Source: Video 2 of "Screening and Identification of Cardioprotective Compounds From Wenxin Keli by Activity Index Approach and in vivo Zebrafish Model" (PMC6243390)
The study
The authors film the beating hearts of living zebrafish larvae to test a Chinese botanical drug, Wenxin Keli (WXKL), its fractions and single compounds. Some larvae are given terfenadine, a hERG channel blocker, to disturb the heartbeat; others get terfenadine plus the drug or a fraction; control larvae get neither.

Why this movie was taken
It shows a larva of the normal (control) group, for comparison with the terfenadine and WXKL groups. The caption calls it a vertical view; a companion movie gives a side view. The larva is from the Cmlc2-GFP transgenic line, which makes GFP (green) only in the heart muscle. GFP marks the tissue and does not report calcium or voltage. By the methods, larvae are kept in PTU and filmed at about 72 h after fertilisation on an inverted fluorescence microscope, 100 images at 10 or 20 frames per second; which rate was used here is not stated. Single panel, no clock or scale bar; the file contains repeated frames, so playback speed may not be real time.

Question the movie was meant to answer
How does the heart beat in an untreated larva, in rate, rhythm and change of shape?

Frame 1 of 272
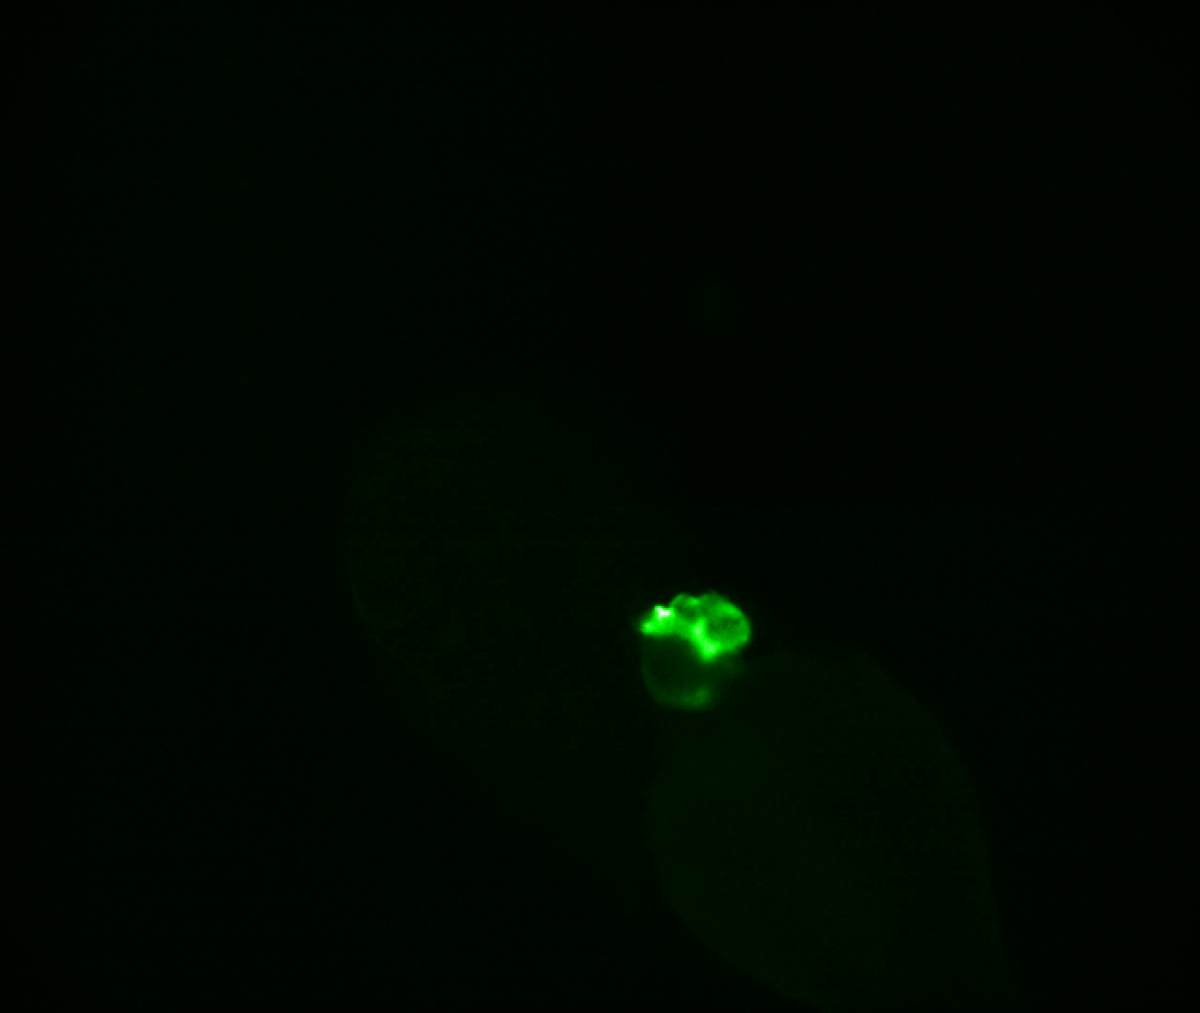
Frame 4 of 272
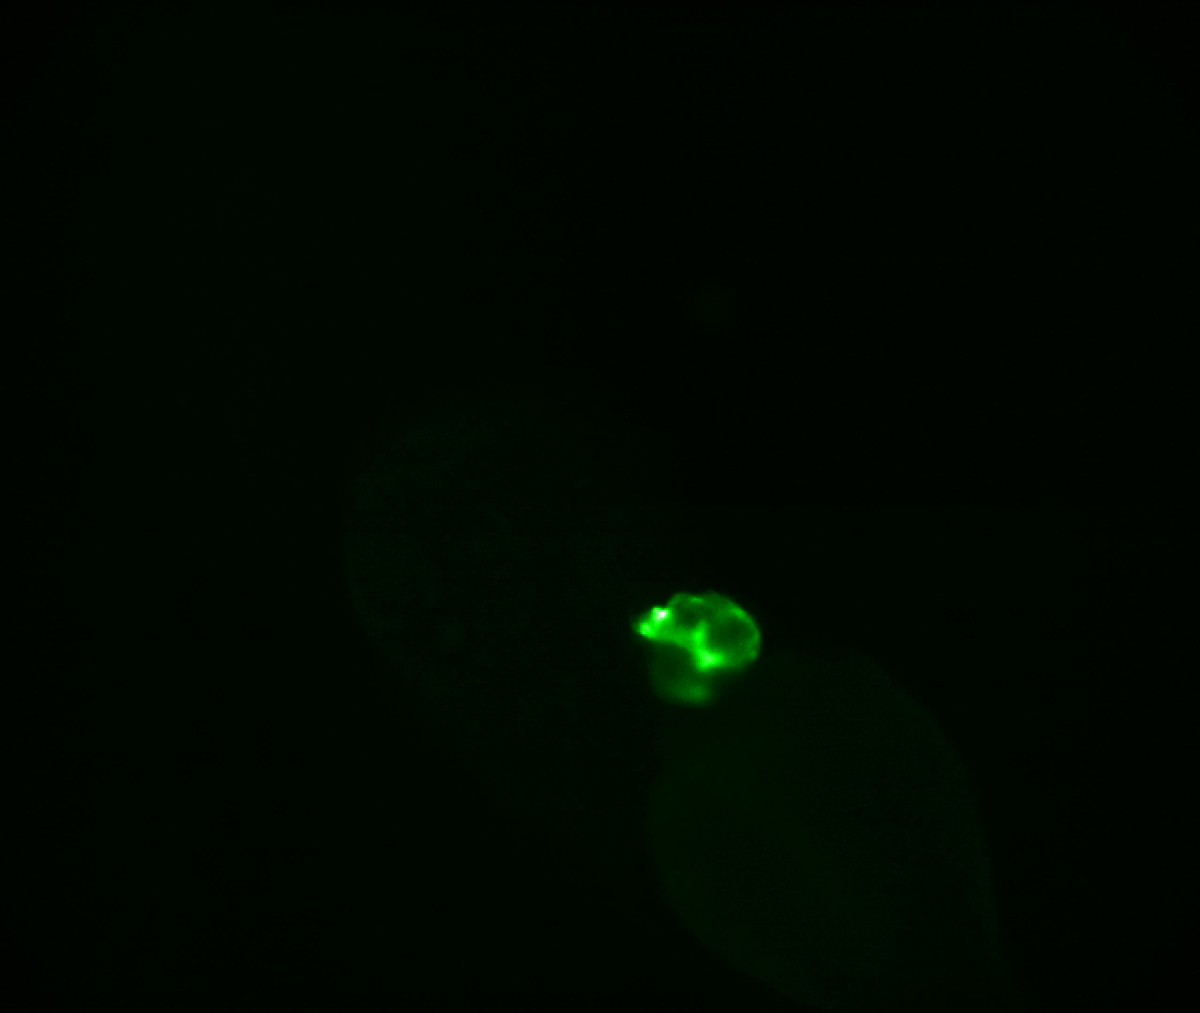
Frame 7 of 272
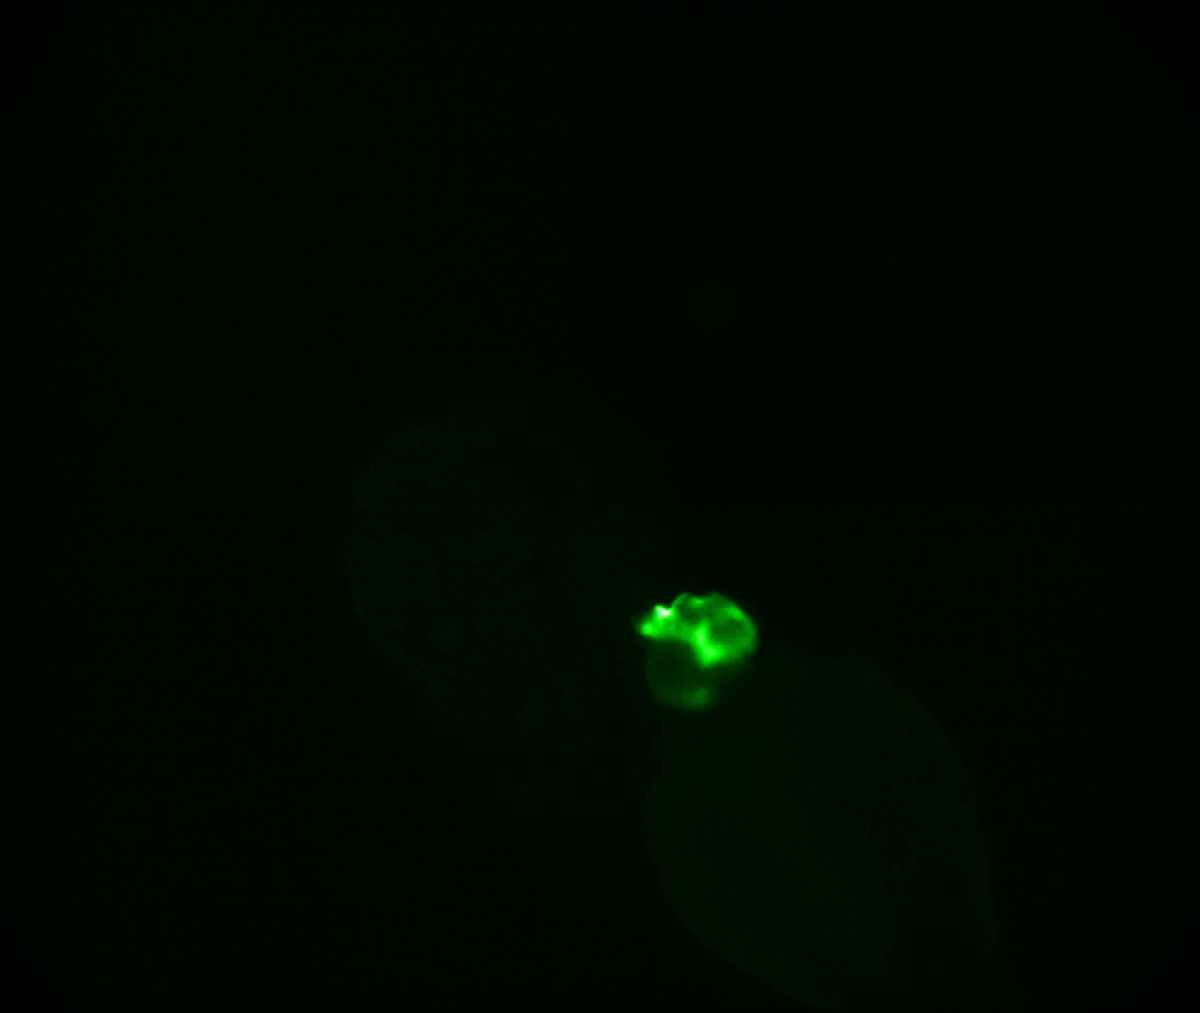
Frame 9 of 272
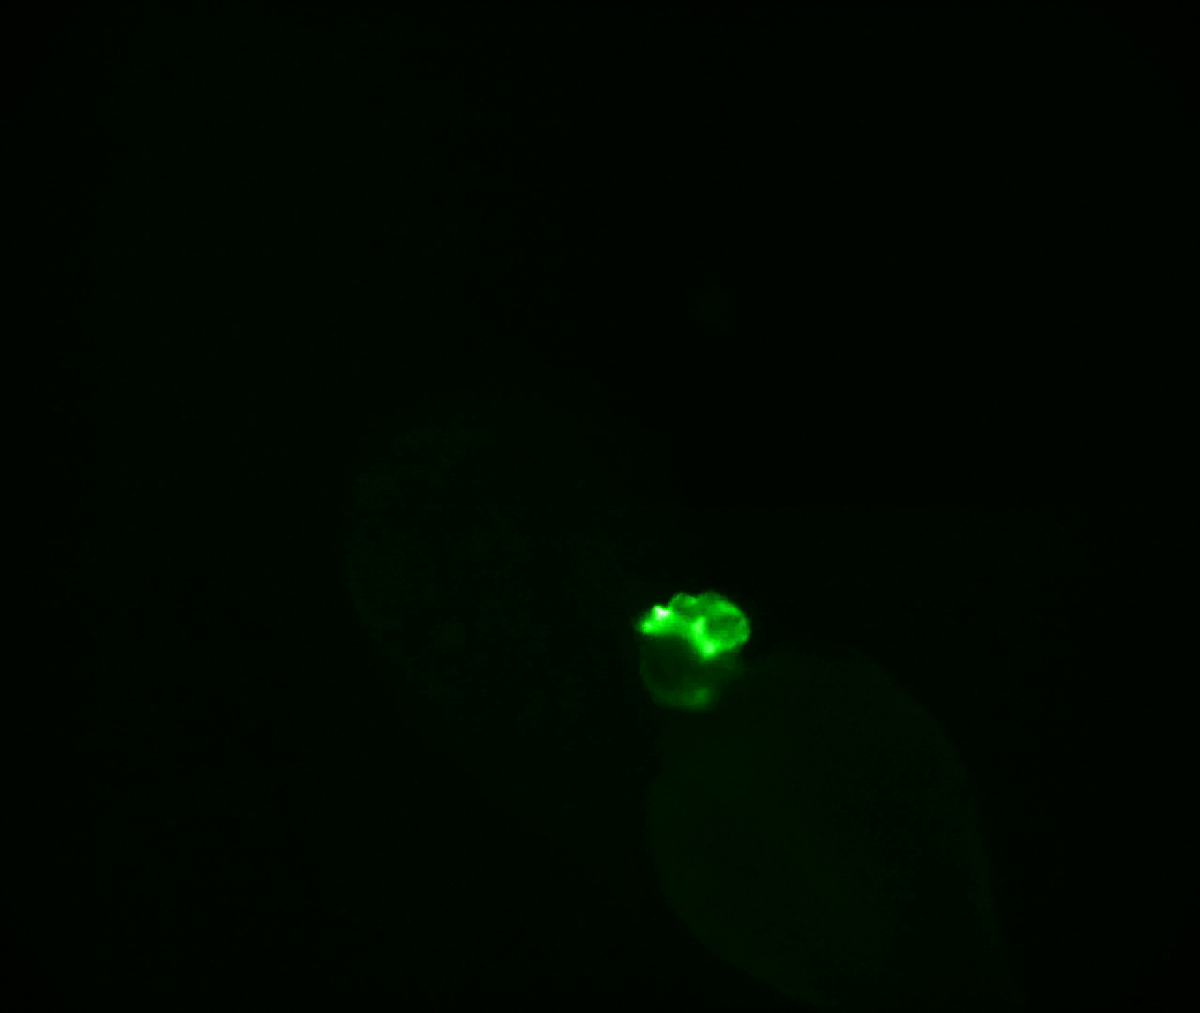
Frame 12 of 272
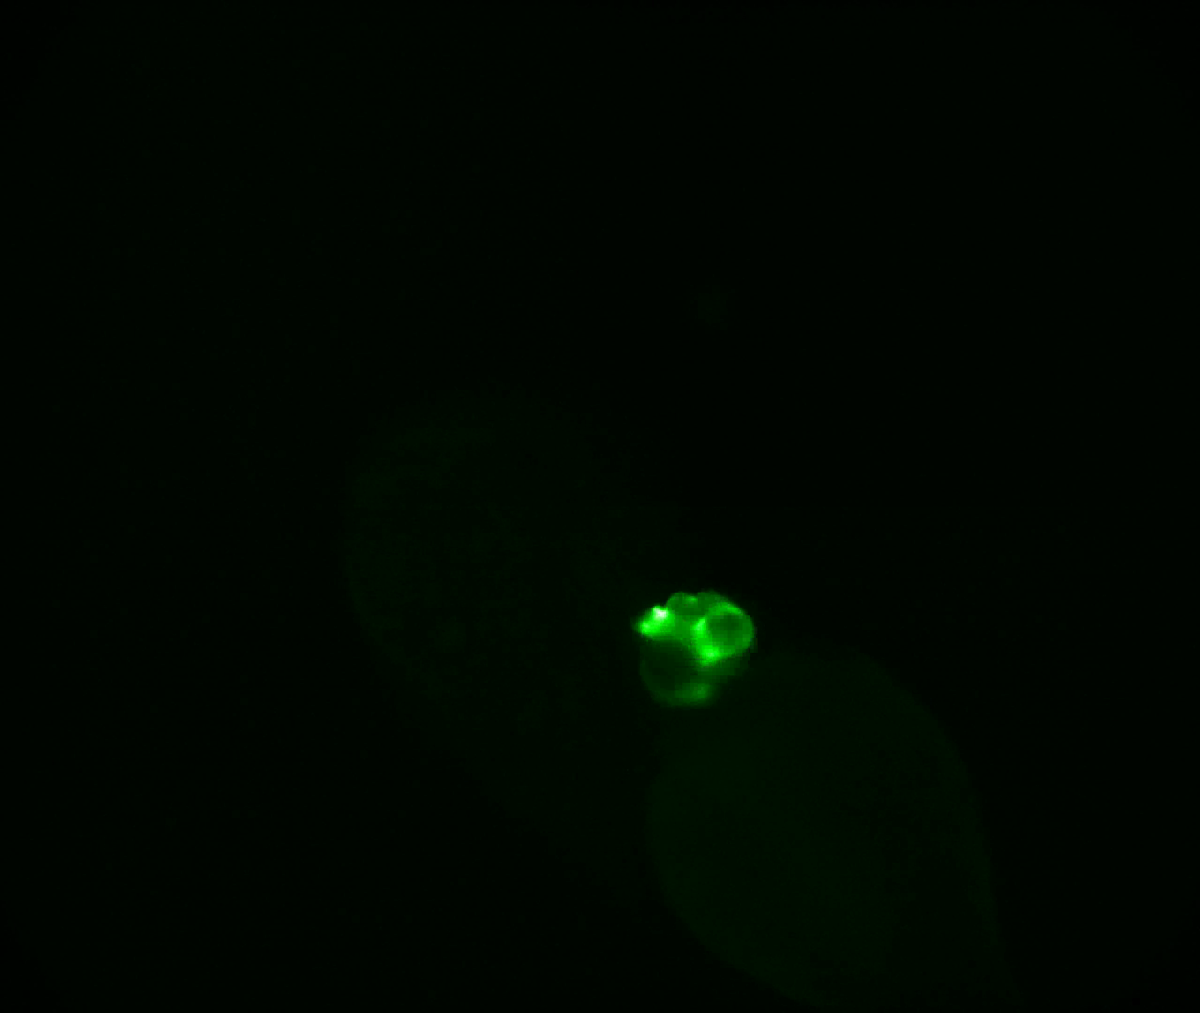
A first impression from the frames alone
The two ends of the ventricular lumen seem to open and close out of step, yolk-side first. In early relaxation (frames 12, 101, 139, 217, 247) the yolk-side cavity is already a round dark lumen while the head-side pocket still looks filled in by muscle signal. The head-side pocket becomes clearly dark mainly when the ventricle is full (frames 4, 16, 85, 193). During shortening (frames 7, 163, 232) the yolk-side cavity narrows and fills with signal while the head-side pocket still looks partly clear. A wave of contraction and relaxation, or blood moved from the yolk-side body toward the outflow, would produce this order (inference). The notes treat the ventricle as one lumen with a quiet head-side end, so a regional delay would be new here and could be an early target of hERG block. Tilt, defocus or a shell moving along the light path could imitate it.

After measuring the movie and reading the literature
Ventricle's head-side cavity appears to lag slightly
In the one untreated zebrafish larva measured, the ventricle's yolk-side cavity appears to open and close a few hundredths of a second before the head-side pocket, an order that is unsurprising from earlier work and that overlapping, moving walls in a flat view could also produce.

No test run here can show why the two cavities differ: GFP marks tissue, the inner walls could not be tracked through systole, and blood was not seen. What can be said is a brightness order in one control larva.

Removing repeated and partly updated frames left 100 images. The first 85 span nearly 24 beats, 3.55 images per beat, about 169 beats/min if filmed at 10 fps, near the authors' 180. Sorted by phase, the yolk-side cavity is dark and round by 0.67-0.75 of the cycle, the head-side pocket by 0.83-0.92. The head-side pocket lags by 0.07-0.09 cycle in fixed regions and 0.05-0.07 by dark area, later at 4 of 4 thresholds. With regions scaled to the moving outline it lags by 0.055, later in 78 of 81 placements; closing is later in 81 of 81, opening in 67 of 81. That is about 20-30 ms, less than one frame interval. The first reader's order is confirmed.

Several results weaken it. The opening lag includes zero across placements, and the darkest moments differ by only 0.015 cycle after scaling. Fixed-region phase ranges for the two cavities just overlap. Outer edges show a shift of the whole ventricle, no wave. The bright wall between the cavities swings into the head-side pocket in systole. Optical-flow area even gave the opposite sign, though its tracking failed. I put a true inlet-to-outflow sequence at about 50% and overlap alone at 45%.

Five other movies give no valid repeat. The control side view shows the same order, but its yolk-side hole never closes and may be the inlet seen end-on. The vertical treated views do not resolve two cavities; the treated side views were only viewed. Sensitivity to hERG block is untested.

The source paper measures whole-heart area and rate, with no regional timing found. The nearest known paper used the same reporter at 3 dpf and describes contraction propagating from the apex and relaxation in a rotational manner toward the atrium. Calcium mapping shows AV canal to outflow conduction at 48 hpf and outer curvature to base at 100 hpf. A small regional delay is therefore ordinary; only this two-cavity measure, in one larva, was not met in five searches. Light-sheet imaging of wall and lumen in several larvae would decide.

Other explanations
1. Motion, tilt and overlap of walls alone (about 45%). For: the bright wall between the cavities moves into the head-side pocket in systole and leaves late; part of the head-side edge moves about 2 px in near antiphase; timing depends on placement. Against: a positive lag remains after outline scaling in 78 of 81 placements, but that scaling does not correct interior overlap.
2. Camera, codec or sampling artefact (under 5%). For: repeated and partly updated frames. Against: these were removed, leaving 100 images that sample the whole cycle. Exposure blur and rolling shutter were not tested; both should affect neighbouring cavities almost alike (established knowledge).
3. Reversed phase order by aliasing (under 3%): would need about 430 beats/min at 10 fps. 20 fps would give about 338 beats/min.
4. Saturation: some heart pixels saturate; the cavity traces still vary by 53-61 grey levels, so unlikely.

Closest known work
Nearest: PMC8284633 (opened). Same: cmlc2:GFP larvae, from 3 dpf; ventricular motion is regionally ordered; contraction more prominent near the apex, relaxation near the atrium; contraction described as propagating from the apex and relaxation in a rotational manner toward the atrium. Differs: 3D wall velocity in four segments, and relaxation toward the atrium is not plainly the yolk-side-first opening here. Left as new: only a two-cavity brightness lag in one larva.
PMC2430899 (opened): calcium conduction AV canal to outflow at 48 hpf, outer curvature to base at 100 hpf. Same: ordered spread. Differs: calcium, not lumen; 72 hpf falls between these stages.
PMC5747520 (opened): calcium activation inflow to outflow, 36-52 hpf, uncoupled hearts.
PMC4161048 (opened): voltage crosses the ventricle rapidly in blebbistatin-stilled hearts, which does not favour a long delay.
PMC10283270 (opened) and PMC5679653 (opened): regional cell displacement and a ventricular flow model; no cavity lag in the passages read.

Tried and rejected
- Optical-flow area: head-side earlier by 0.03 (about 0.01 in each half), opposite to my reading; not used because tracking jumped 17-21 px and gave a negative area in systole. Its motion-tracked brightness gave a head-side lag of about 0.2, equally unusable.
- 10th-percentile darkness of the yolk-side box: contaminated by background.
- Outer-edge phase by angle: whole-ventricle shift, no wave.
- Video 1 as a repeat: darkest at 0.28 (hole) and 0.47 (head-side zone) in fixed regions, 0.38 and 0.41 by dark area; the hole never closes.
- Video 6 phase sorting: uneven steps, ventricle saturated.
- hERG sensitivity: not testable; Video 4 cavities unresolved.
Correction: my first draft gave 729 placements; the script used 81.

